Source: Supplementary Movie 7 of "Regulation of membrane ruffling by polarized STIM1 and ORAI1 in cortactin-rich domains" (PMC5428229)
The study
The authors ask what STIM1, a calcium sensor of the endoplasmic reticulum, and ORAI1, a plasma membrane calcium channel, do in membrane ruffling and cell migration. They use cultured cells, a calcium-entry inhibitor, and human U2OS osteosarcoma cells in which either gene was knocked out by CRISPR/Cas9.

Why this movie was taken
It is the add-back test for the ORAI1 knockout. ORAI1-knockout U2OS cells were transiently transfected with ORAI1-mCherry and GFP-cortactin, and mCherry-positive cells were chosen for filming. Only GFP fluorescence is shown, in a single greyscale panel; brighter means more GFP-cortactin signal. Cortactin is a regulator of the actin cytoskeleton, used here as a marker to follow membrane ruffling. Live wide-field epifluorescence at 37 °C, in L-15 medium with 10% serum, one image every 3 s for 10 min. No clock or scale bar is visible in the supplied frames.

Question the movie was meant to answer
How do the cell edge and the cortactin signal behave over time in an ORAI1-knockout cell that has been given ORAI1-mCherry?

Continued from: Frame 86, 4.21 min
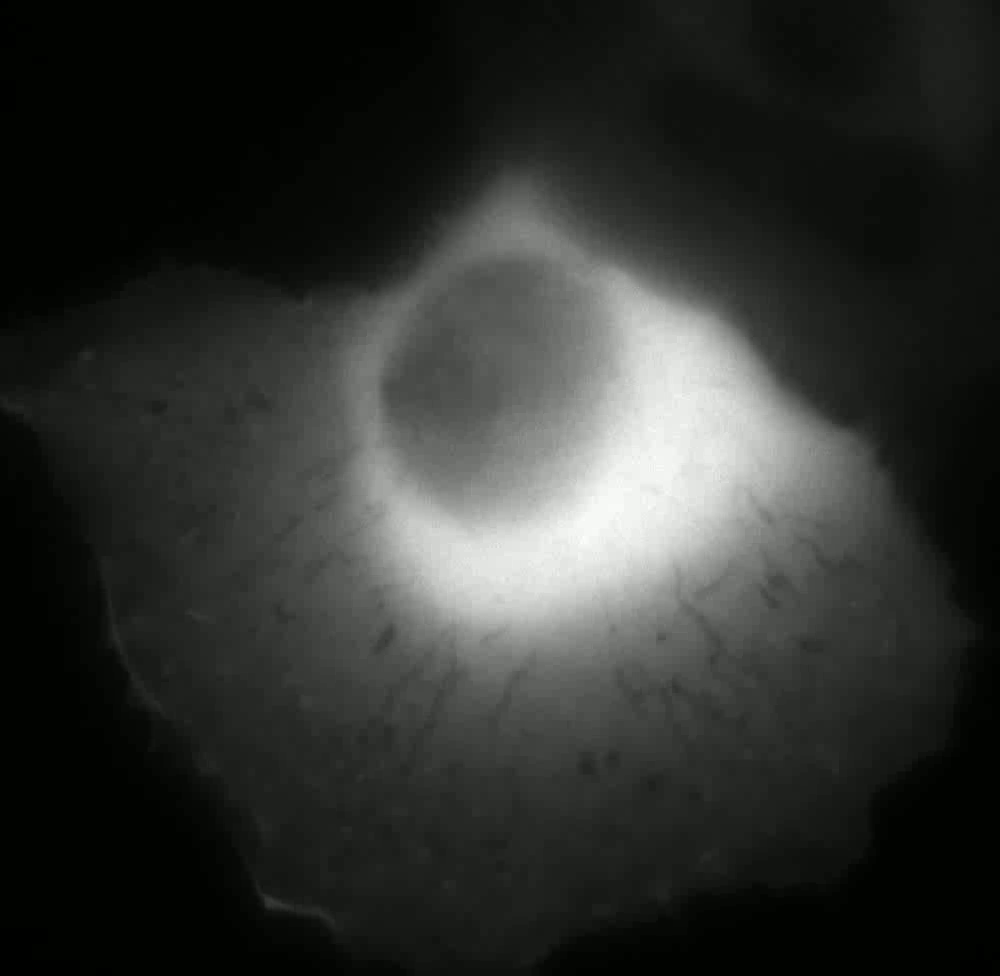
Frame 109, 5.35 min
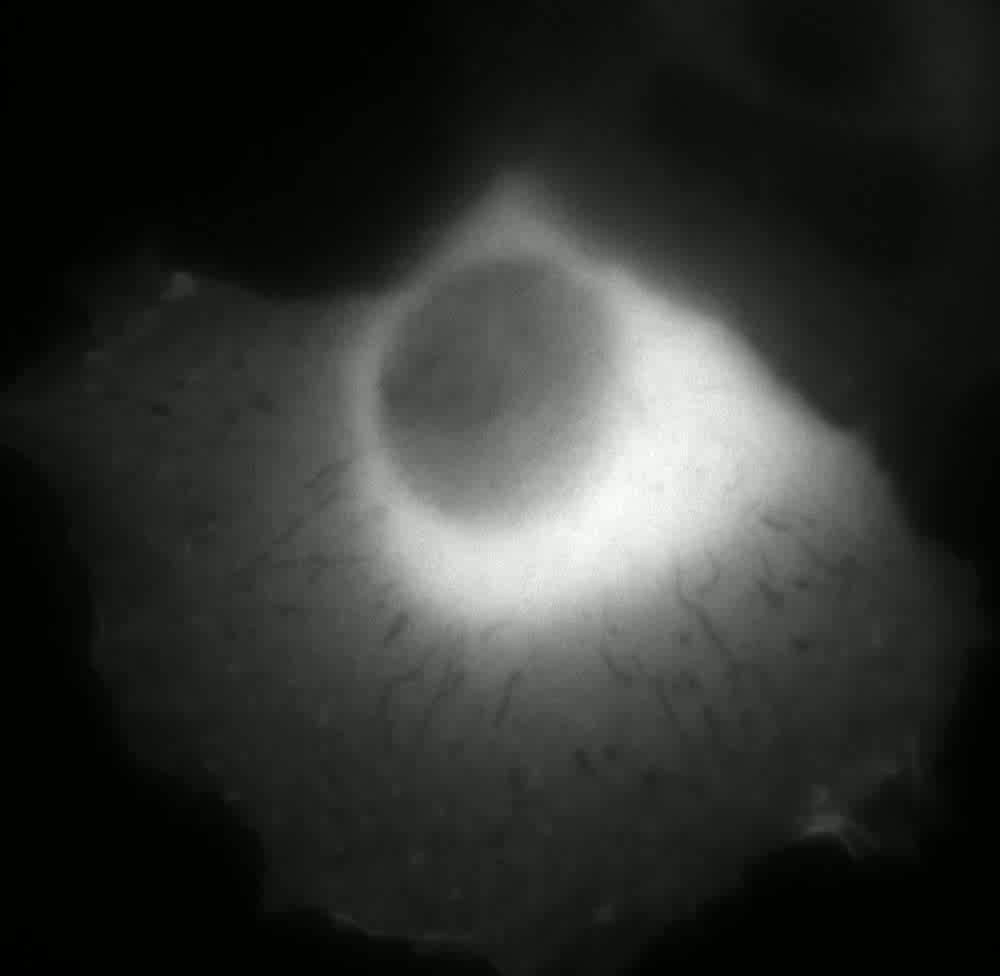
The cell passes from protrusion into ruffling between the far tip and the opposite corner. A dim sheet fills most of the notch there by about 4.6 min, when a short cortactin line is visible behind its front. The line thickens, and a fainter arc extends from it behind the outer rim, suggesting a ruffle rising or travelling back from the front. By 5.35 min it has gathered into a compact, star-shaped patch, and the membrane in front of it has pulled back almost to the patch. Between the patch and the opposite corner the thin sheet is still present: it kept spreading until about 5.15 min and only its outer rim has begun to draw in, so the dark wedge there is thin cytoplasm rather than an open gap. As with the earlier bud, the patch is probably a folding, poorly anchored sheet, so cortactin recruitment and stacked membrane may both brighten it.

Below the lobe, retraction reverses: the cortactin line breaks up by about 4.75 min as a dim, rounded sheet pushes past it. At the far tip, the line first lengthens along the margin, then weakens as the edge draws in after about 5.1 min. A cortactin patch also forms near the lobe's former upper edge, behind dim membrane.

Active sites keep relocating around a stationary nucleus, so ruffling persists without net migration.

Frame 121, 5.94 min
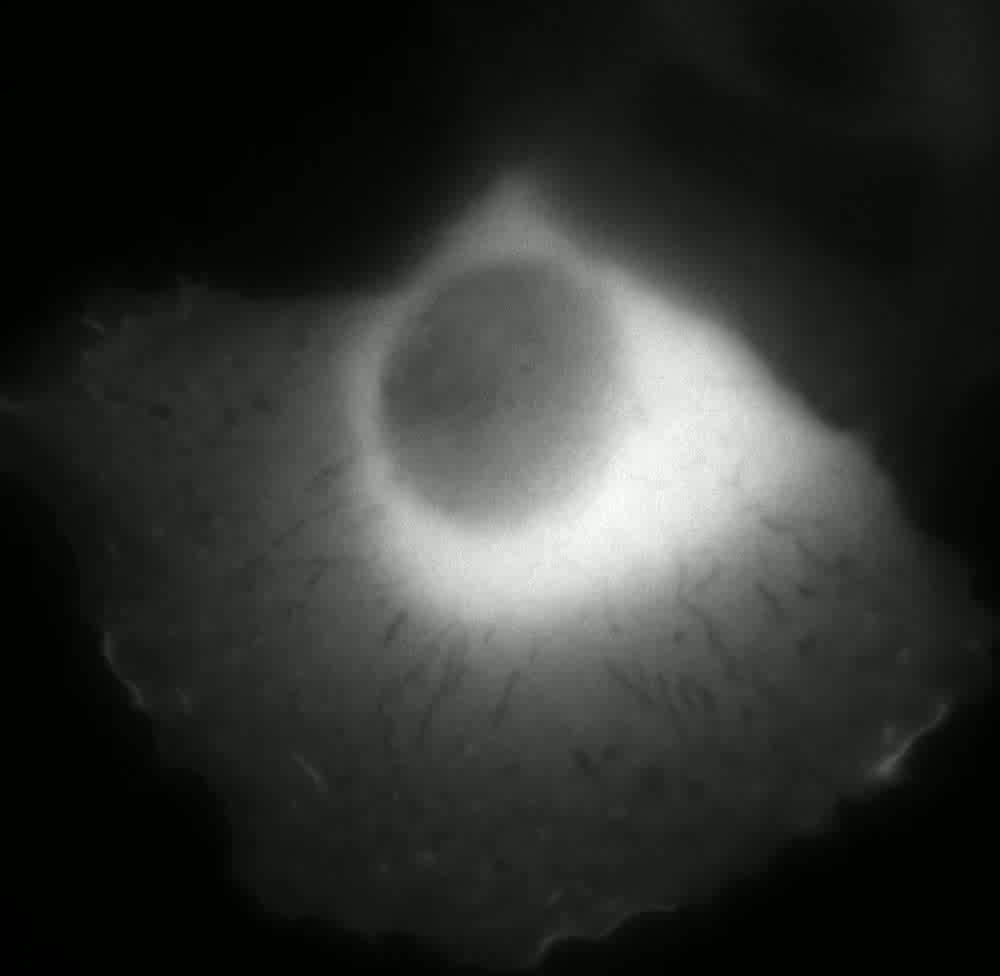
The cell resolves the folded patch between the far tip and the opposite corner and rebuilds a ruffle closer to that corner. The star-shaped patch spreads and weakens by about 5.6 min, while a second cortactin focus, already emerging nearer the corner, brightens. The thin sheet that still spanned the space between patch and corner now collapses, mostly between about 5.5 and 5.75 min, and by 5.84 to 5.94 min cortactin forms a sharp line along the retracted edge. On the far-tip side the margin hardly moves, with only a slight dim advance. Again, cortactin peaks at withdrawal, although folding of the lost sheet could contribute.

At the far tip, the old line fades by about 5.5 min as its own edge finishes drawing in and the lamella fills outward nearby; a new line appears on the opposite flank, where the edge withdraws. Below the lobe, a cortactin line appears by 5.84 min, as does a separate inner streak that has been strengthening since about 5.5 min well behind the edge, possibly a dorsal ruffle. The patch at the lobe's upper edge opens into a thin line, then breaks into short segments. Branched actin is probably turning over locally, with the nucleus still in place.

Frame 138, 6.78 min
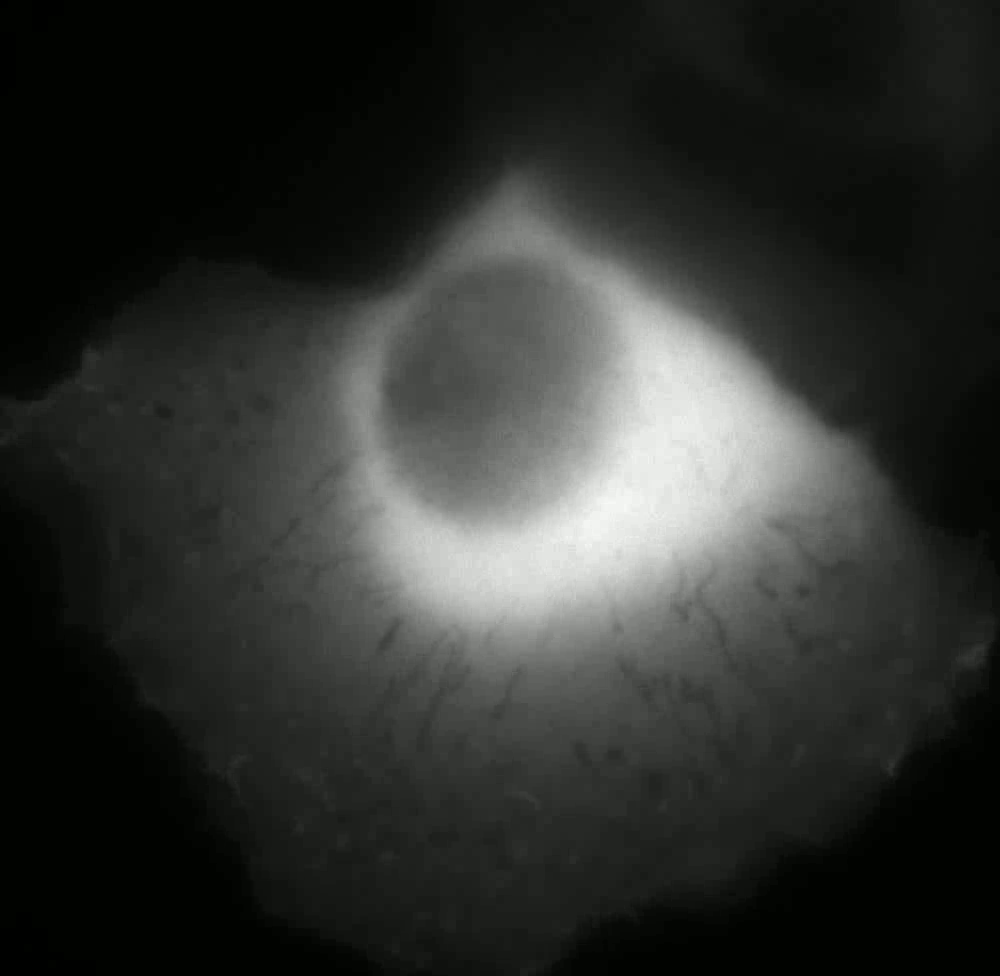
The cell now lets most of its sharp cortactin lines dissolve while ruffling moves to new corners. The line near the opposite corner shrinks from about 6.1 min to a small point, as a second focus appears further around the corner by 6.24 min and becomes a compact patch, with dim membrane spreading toward the nucleus. At the far tip, the line broadens at about 6.24 min, then is gone by 6.6 min, leaving a dim, ragged margin. These losses without clear withdrawal suggest local branched-actin disassembly or ruffles flattening, though slight defocus could contribute.

Across the lobe, opposite movements run side by side: the upper margin bulges outward nearer the nucleus without cortactin enrichment, while the outer part draws in, with cortactin at its tip by 6.34 min and at the new corner by 6.78 min. Below the lobe, one line fades as dim membrane extends nearby; another forms nearer the far tip at about 6.5 min, then fragments. Withdrawal and cortactin enrichment thus still often coincide, around a stationary nucleus.

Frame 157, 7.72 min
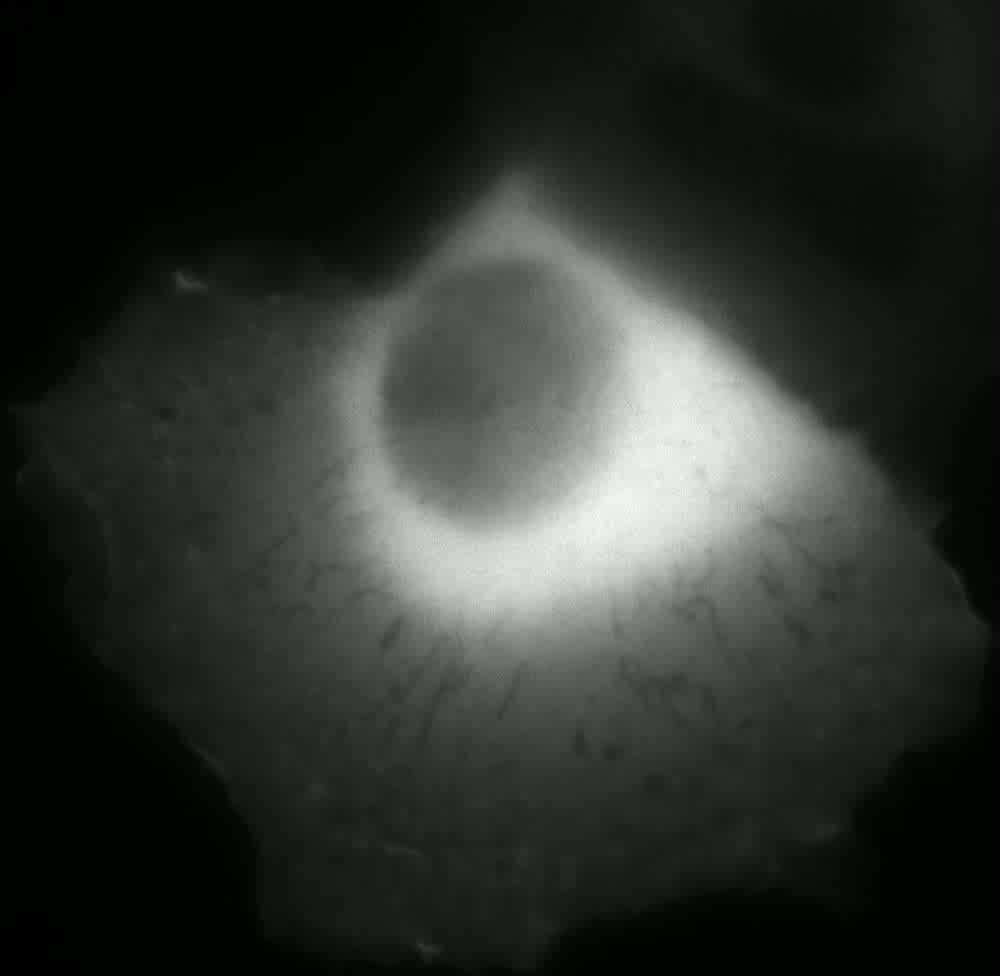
The cell runs a complete ruffle cycle between the far tip and the opposite corner, in under a minute. The corner's compact cortactin patch and nearby point fade by about 7.1 min as a dim sheet fills the margin between them. That advance ends at about 7.0 to 7.15 min and the edge then gives back half or more of its gain by about 7.3 min. A cortactin line forms at the withdrawing edge by 7.23 min, keeps brightening for another 10 to 15 s while the edge is nearly still, forms a ragged band by 7.43 min, and breaks up as thin membrane spreads beyond it. Cortactin therefore starts to build during retraction and peaks in the pause that follows, as if branched actin is gathered or reassembled at the edge before the next push.

Around the corner toward the nucleus, a ragged veil draws in after 7.43 min, leaving a smooth, cortactin-lined edge by 7.72 min. That repeats the link with withdrawal, though folding may contribute. On the lobe, the tip retracts slightly, while a cortactin spot grows into a patch behind dim membrane at the upper margin. A new patch also marks the far tip. Branched-actin activity thus probably keeps restarting locally, with the nucleus in place.

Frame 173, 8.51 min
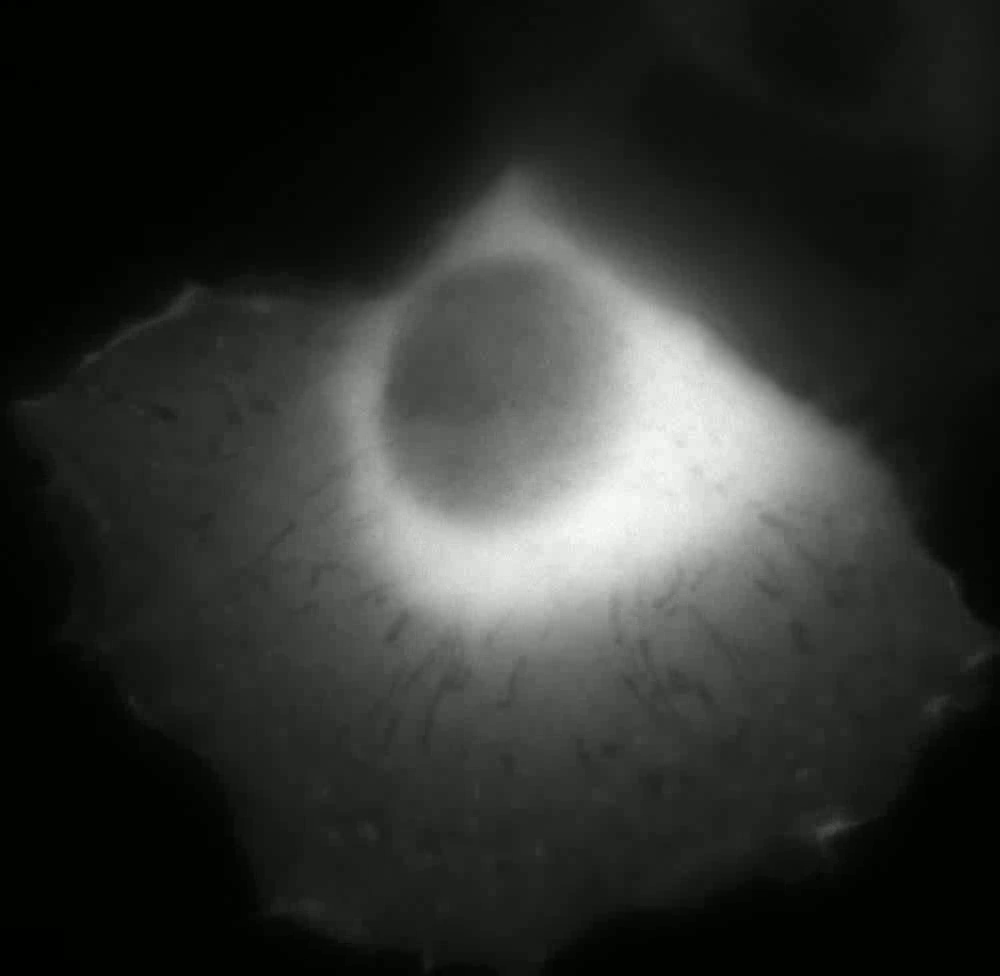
The cell now concentrates its strongest ruffling on two sides at once, the lobe and the flank between the far tip and the opposite corner. On the lobe, the cortactin patch on the upper margin lasts until about 8.1 min, then gives way to a line that lengthens along the edge toward the lobe tip by 8.51 min. Over the same period the dim veil outside it draws in, leaving a sharp edge, again linking cortactin to withdrawal, though folding could add brightness.

On the far-tip side of the other flank, a dim, ragged sheet retracts and cortactin gathers into a branched patch by about 8.3 min. The neighbouring notch fills with thin membrane lacking a strong line, while the opposite corner's old line mostly fades and two new foci appear around it.

The far-tip patch fades by about 8.1 min as weaker signal arises nearby. Branched actin is probably being reassembled at new sites, with the nucleus still in place.

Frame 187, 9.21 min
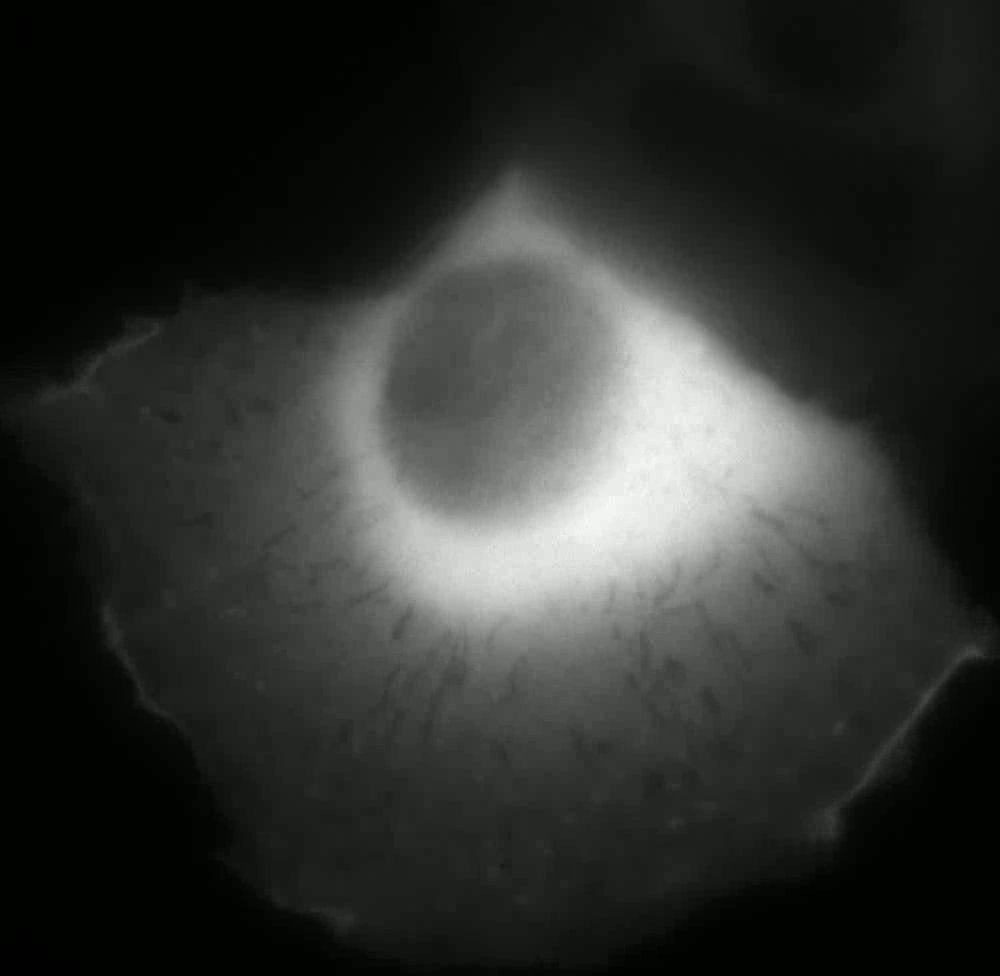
The cell now coordinates ruffling along a long stretch of edge between the opposite corner and the neighbouring corner toward the far tip, where it previously had separate foci. A bulging dim sheet between those foci draws in, and cortactin spreads up from the lower patch by 8.76 min to form a nearly continuous line by 8.86 min. The edge becomes straight, then slightly hollow, as if pulled taut between two anchored ends, probably by actomyosin tension. The line then persists for about 20 s with little further withdrawal, so cortactin enrichment outlasts the movement; by 9.21 min a faint veil extends past its lower part.

The lobe's upper margin withdraws with its cortactin line, leaving short spikes, while dim membrane spreads at its tip. Below it, a projection retracts and a line forms by about 8.8 min. Near the far tip, the margin instead expands before a short band sharpens at about 9.1 min. Protrusion and retraction thus remain locally controlled, with the nucleus in place.

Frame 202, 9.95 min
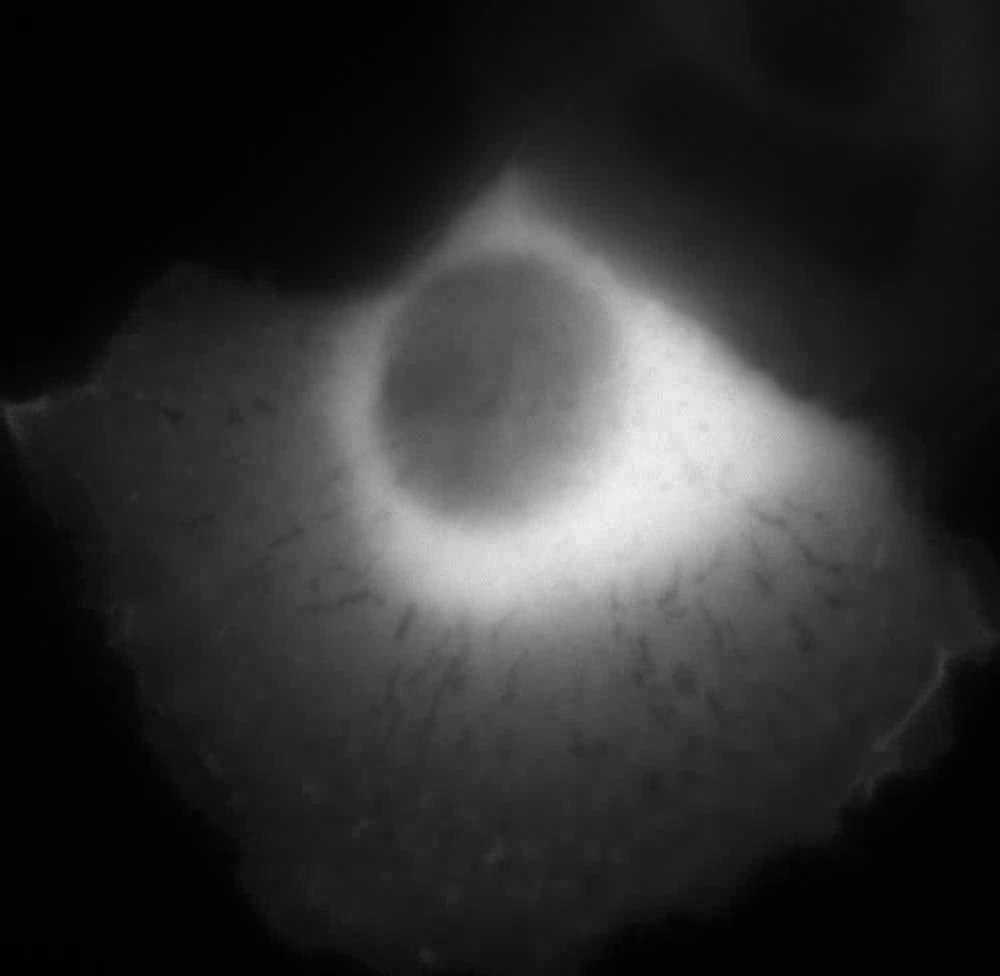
The cell ends the movie by pushing out again along much of its edge, so the taut cortactin line between the opposite corner and its neighbour was a pause rather than an end point. The veil at the line's lower part widens from about 9.3 min. A fold forms there by 9.8 min, and by 9.95 min dim, ragged membrane lies beyond nearly the whole line, which stays near its former position but weakens and fragments below. This fits new branched actin pushing from a firmer inner boundary while the old ruffle disassembles. Around the opposite corner, a second thin sheet spreads toward the nucleus.

On the lobe, the upper margin bulges outward as its line breaks up, leaving cortactin mainly at the tip. The line below the lobe fades by about 9.8 min, and the band near the far tip by 9.46 min.

Over 10 min, this ORAI1-mCherry cell keeps ruffling around a stationary nucleus. That is compatible with rescue, but proof needs matched knockout cells, and calcium entry was not measured here.

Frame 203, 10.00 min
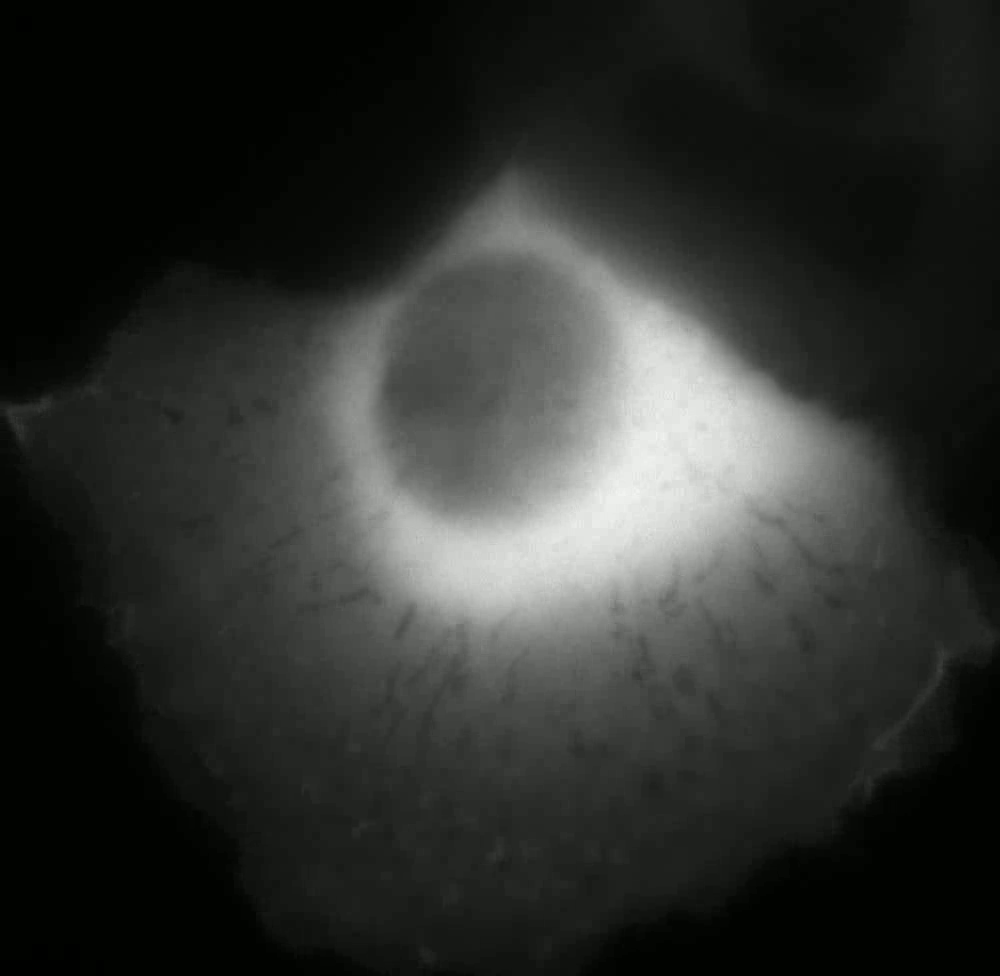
The cell does not visibly change over these last 3 s, about one camera interval. The cortactin line between the opposite corner and its neighbour still lies behind the dim, ragged membrane that spread past it. Cortactin also remains at the lobe tip, and the nucleus, perinuclear cytoplasm and dark organelle-like streaks hold their places.

That fits the pace seen throughout: ruffles here form and dissolve over tens of seconds, so branched-actin assembly and membrane folding would shift the edge little in a single interval. The movie therefore stops partway through a protrusive phase, and these frames cannot show whether the new sheets will anchor or fold back into another cortactin-rich ruffle.

